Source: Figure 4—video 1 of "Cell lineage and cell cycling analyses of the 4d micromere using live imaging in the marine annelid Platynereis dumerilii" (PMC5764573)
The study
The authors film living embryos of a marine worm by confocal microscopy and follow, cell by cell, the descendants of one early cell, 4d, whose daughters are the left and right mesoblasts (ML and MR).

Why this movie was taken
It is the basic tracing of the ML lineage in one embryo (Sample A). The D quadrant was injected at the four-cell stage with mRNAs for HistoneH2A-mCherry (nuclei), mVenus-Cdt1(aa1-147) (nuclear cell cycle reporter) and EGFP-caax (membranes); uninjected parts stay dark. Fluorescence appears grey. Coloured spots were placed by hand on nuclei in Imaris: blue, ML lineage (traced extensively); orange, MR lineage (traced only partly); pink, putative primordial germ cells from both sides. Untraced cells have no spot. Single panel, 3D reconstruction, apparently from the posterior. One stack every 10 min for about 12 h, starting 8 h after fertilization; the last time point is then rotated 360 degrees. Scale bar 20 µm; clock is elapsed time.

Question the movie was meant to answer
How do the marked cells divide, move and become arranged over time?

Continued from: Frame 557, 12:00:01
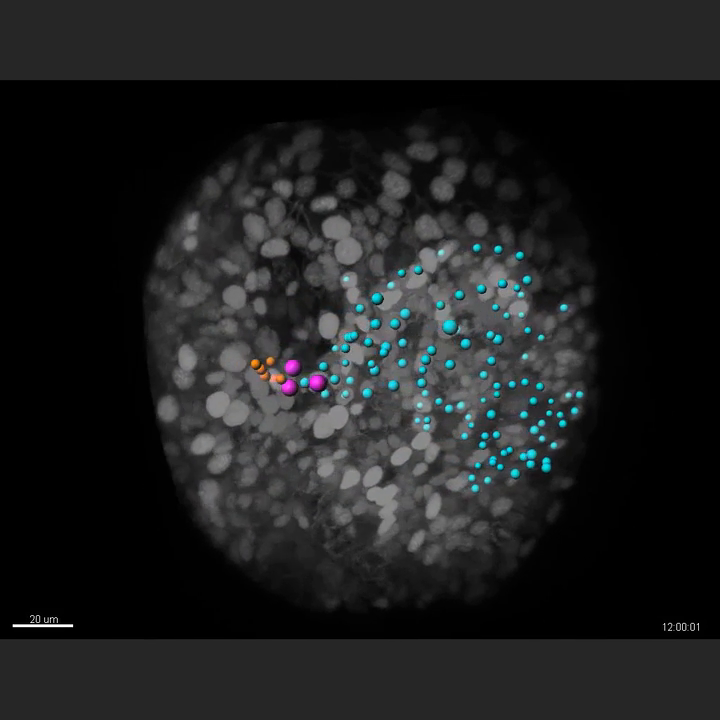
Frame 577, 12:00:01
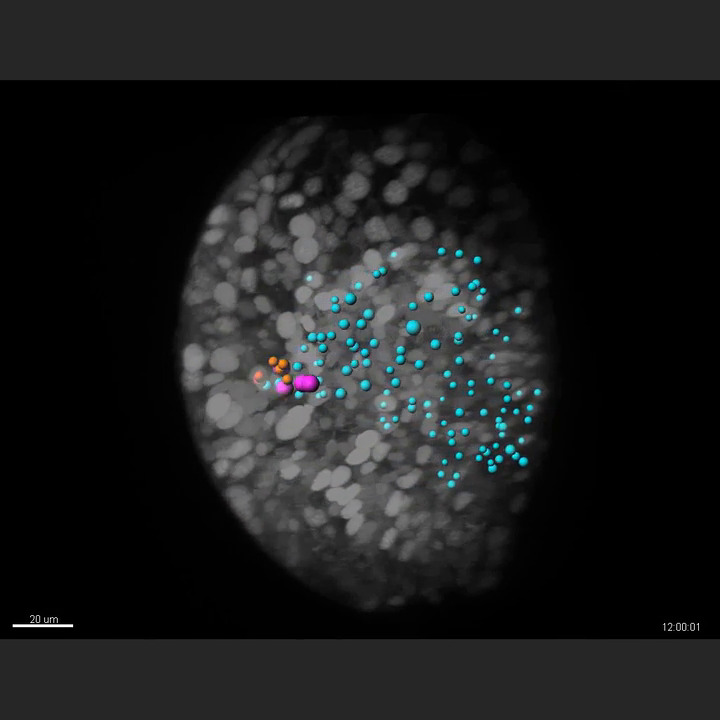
No development occurs here: the clock is still 12:00:01 and only the viewpoint turns. The ML mesoderm remains broadly face-on, narrowing slightly from about 86 to 80 µm while keeping its height of about 75–80 µm, as expected of a shallowly curved sheet turning obliquely.

The traced MR cells run through depth beside the germ cells. Most swing toward the germ cells and begin to cover one, while one swings about 5 µm the other way, reversing their apparent order. Only three germ cells are now distinguishable, two nearly superimposed; the missing one is probably hidden by MR. The ML descendant previously seen between germ cells appears to slide past them toward MR, so that apparent companionship may partly have been overlap in depth.

The dark area at the posterior end nearly disappears as labelled nuclei cross it, suggesting a pocket bordered by cells rather than a broad cell-free area.

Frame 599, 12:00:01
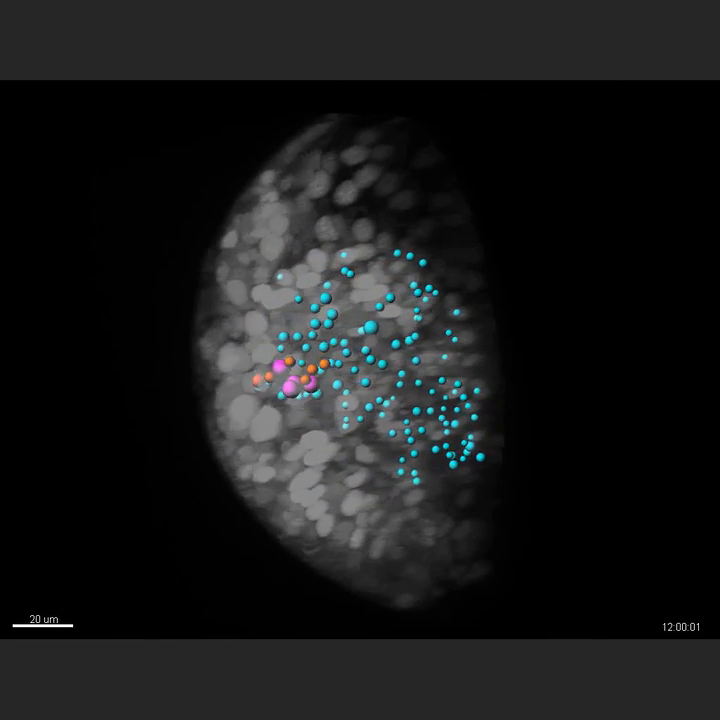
No development occurs here: the clock is still 12:00:01 and only the viewpoint turns. As it approaches profile again, the traced MR chain opens from about 10 to 22 µm. Its inner cells sweep across the germ cells and now overlap ML's medial cells in projection, while its two outermost cells barely shift. MR therefore runs inward from the posterior, roughly in the same direction as ML but on the other side of the germ cells, as expected of paired bands sharing a posterior midline origin.

One ML descendant stays beside those outermost MR cells throughout the turn. They are thus probably true neighbours near the midline, rather than cells aligned only by the view.

The germ cell hidden by MR reappears early in the turn, although two others now nearly coincide. ML's width falls from about 80 to 67 µm with little change in height, again fitting a thin sheet. Its lower cluster lies near the deep imaging limit, so mesoderm may extend further.

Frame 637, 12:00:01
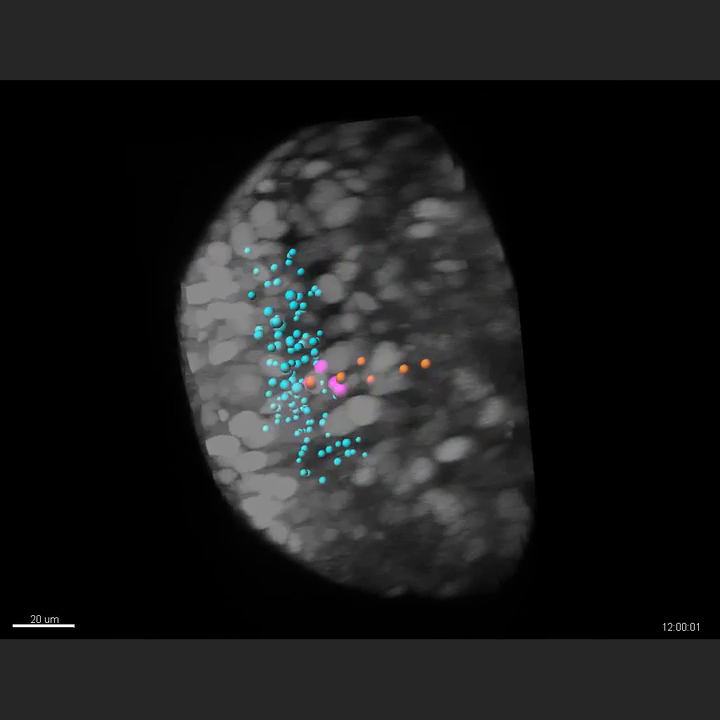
No development occurs here: the clock is still 12:00:01 and only the viewpoint turns, now past profile. The turn separates the two mesodermal halves. The traced MR chain lengthens from about 22 to 38 µm and then levels off, so it now lies nearly across the line of sight. The earlier 25–30 µm lengths were therefore foreshortened. MR cells that overlapped ML in the last view now extend away from it, confirming that they occupy the opposite side of the germ cells, as expected of bands diverging from a shared midline.

ML mesoderm closes to a main band about 25 µm across and about 75 µm high, again fitting a thin sheet. Its lower cluster swings from well beyond the germ cells to almost directly beneath them, so most of that offset is depth.

Four germ cells separate during the turn, and one then passes partly behind the innermost end of the chain in this view, where ML descendants also remain. Large unmarked nuclei flank the MR chain; whether they are ectoderm or untraced MR is unclear.

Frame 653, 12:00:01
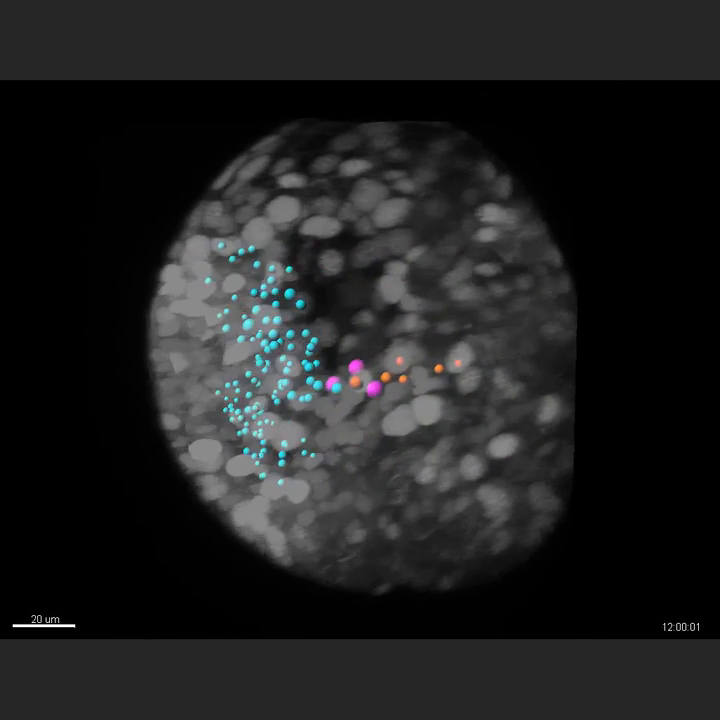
No development occurs here: the clock is still 12:00:01 and only the viewpoint turns, now apparently returning toward the posterior. The ML mesoderm opens again, its main band widening from about 25 to 35 µm while its height stays near 75 µm, as a thin sheet should. The lower cluster swings from beneath the germ cells to beneath the lateral part of ML, moving nearly 30 µm relative to them. This supports its lying at a quite different depth along the flank.

The innermost traced MR cell, which overlapped ML, now stands clear of it with a germ cell between. The germ cells thus sit where the two mesodermal halves meet. One ML descendant stays within about 4 µm of that germ cell in projection throughout, so it may be a true neighbour after all. The fourth germ cell passes behind an MR cell and is probably hidden.

The dark pocket at the posterior end, the future anus in the authors' labelling, reopens medial to upper ML, so the newest mesoderm probably lies alongside it.

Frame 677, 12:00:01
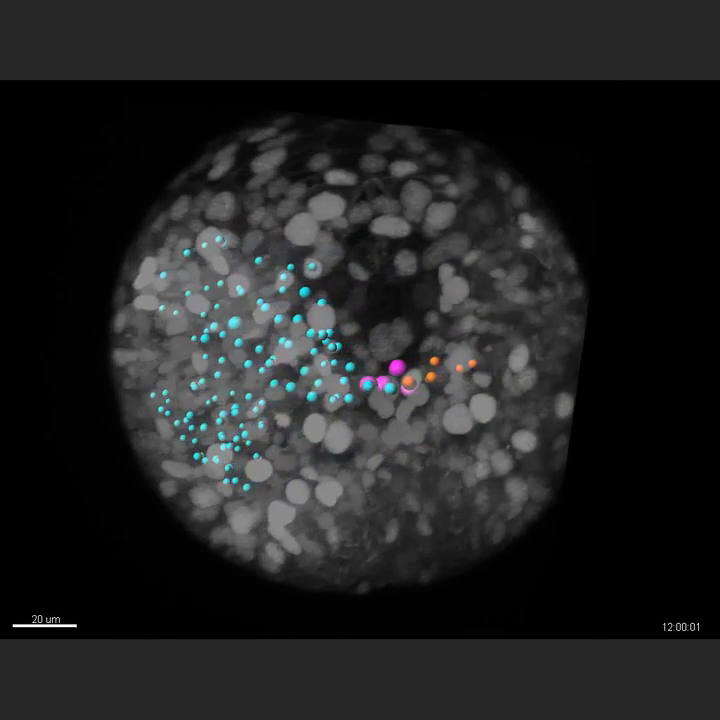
No development occurs here: the clock is still 12:00:01 and only the viewpoint turns, back toward the posterior. The whole ML mesoderm, midline cells included, opens steadily from about 41 to 74 µm across while its height changes little, again fitting a thin, curved sheet. Its lower cluster swings laterally, while cells near the midline swing the opposite way, so the sheet runs inward, that is anteriorly, along the flank. The study's clonal map gives this layout a meaning: the deep lower cluster is mesoderm of the cryptic and first segments, the upper part the second, and the part beside the posterior end the third, so older clones lie farther forward. The traced MR chain shortens from about 33 to 20 µm as it turns toward the line of sight.

The fourth putative germ cell emerges from behind the innermost MR cell, so all four are present. The ML descendant that seemed paired with one germ cell slides about 7 µm away to lie by another, and a second ML cell takes its place. That pairing was therefore partly overlap in depth. These ML cells, progeny of 8ML in the sub-lineage tracing, and the innermost MR cell shift farther than most germ cells, so they probably lie slightly posterior to them, where a posterior growth zone could later form.

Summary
The mesoblasts ML and MR found left and right trunk mesoderm by stem-cell-like budding followed by division of the daughters. At 0:00 each is a single large cell, with four small putative germ cells already beside them. ML buds about every 30–40 min until 3:10, when it leaves a large blast cell, 8ml, and a small midline remnant, 8ML. After that the blast cells drive growth, 8ml itself dividing unequally with a cycle of about 40 min. ML has seven visible traced descendants by 2:56, about 22 by 4:45, 36 by 6:20, 70–75 by 8:22 and 110–125 by 11:15. Early divisions pack cells into a compact territory. From about 6:20 the lineage spreads laterally, then dorsally along the flank, so cell rearrangement probably joins division in shaping it. 8ML rests until about 6:44. The macromere 4D divides at 2:02–2:16. The germ cells do not visibly divide; they gather at the midline by 2:56 and shift toward the posterior end by 8:22. Probably ectodermal cells fill the ventral notch by about 10:35, consistent with epiboly. Rotation at 12:00:01 shows ML mesoderm as a thin, curved sheet beneath an outer layer, with germ cells between ML and MR.

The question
Partly answered. ML proliferates in bursts, then appears to slow (2:56–11:15). Its territory narrows by 6:20, spreads from 8:22 and ends as a curved left sheet, tapering to the germ cells at the midline. Face-on and edge-on views at 12:00:01 show this arrangement best. The study's sub-lineage movies add that earlier clones lie farther forward: cryptic and first segments in the deep ventral cluster, the third beside the posterior end. Traced MR cells form a chain diverging on the opposite side. The germ cells cluster without dividing. Spindle axes and much later parentage are not clear from this movie alone, because the spots carry no lineage links and stacks 10 min apart can miss divisions. Partial MR tracing prevents a left–right comparison, and rotation reveals position, not movement.

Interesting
1. Putative germ cells stay at four while ML expands about a hundredfold. Other work supports early arrest: germ cells take up EdU at 6–8 h after fertilization but not from 8 h on [PMC3348064]. I am confident that no division is visible. Cdt1 reporter traces of these cells would test which phase they stop in, and Vasa staining of the filmed embryo their identity.

2. ML's apparent doubling time lengthens from roughly 1 h (2:56–4:45) to 2 h (6:20–8:22) and 4 h (8:22–11:15). Longer cycles, withdrawal of some cells or cells lost near the imaging limit could explain this. I am moderately confident in the slowing. Per-cell cycle lengths from the tracks, with deeper imaging, would separate these.

3. 8ML stays single for about 3.5 h, then divides near 6:44, almost 15 h after fertilization, and reaches five cells among the germ cells by the end. Cells of the mesodermal posterior growth zone begin taking up EdU from 14 h [PMC3348064], so 8ML's progeny could be its founders; that link is a guess. Longer tracking, growth zone markers and laser ablation of 8ML would test it.

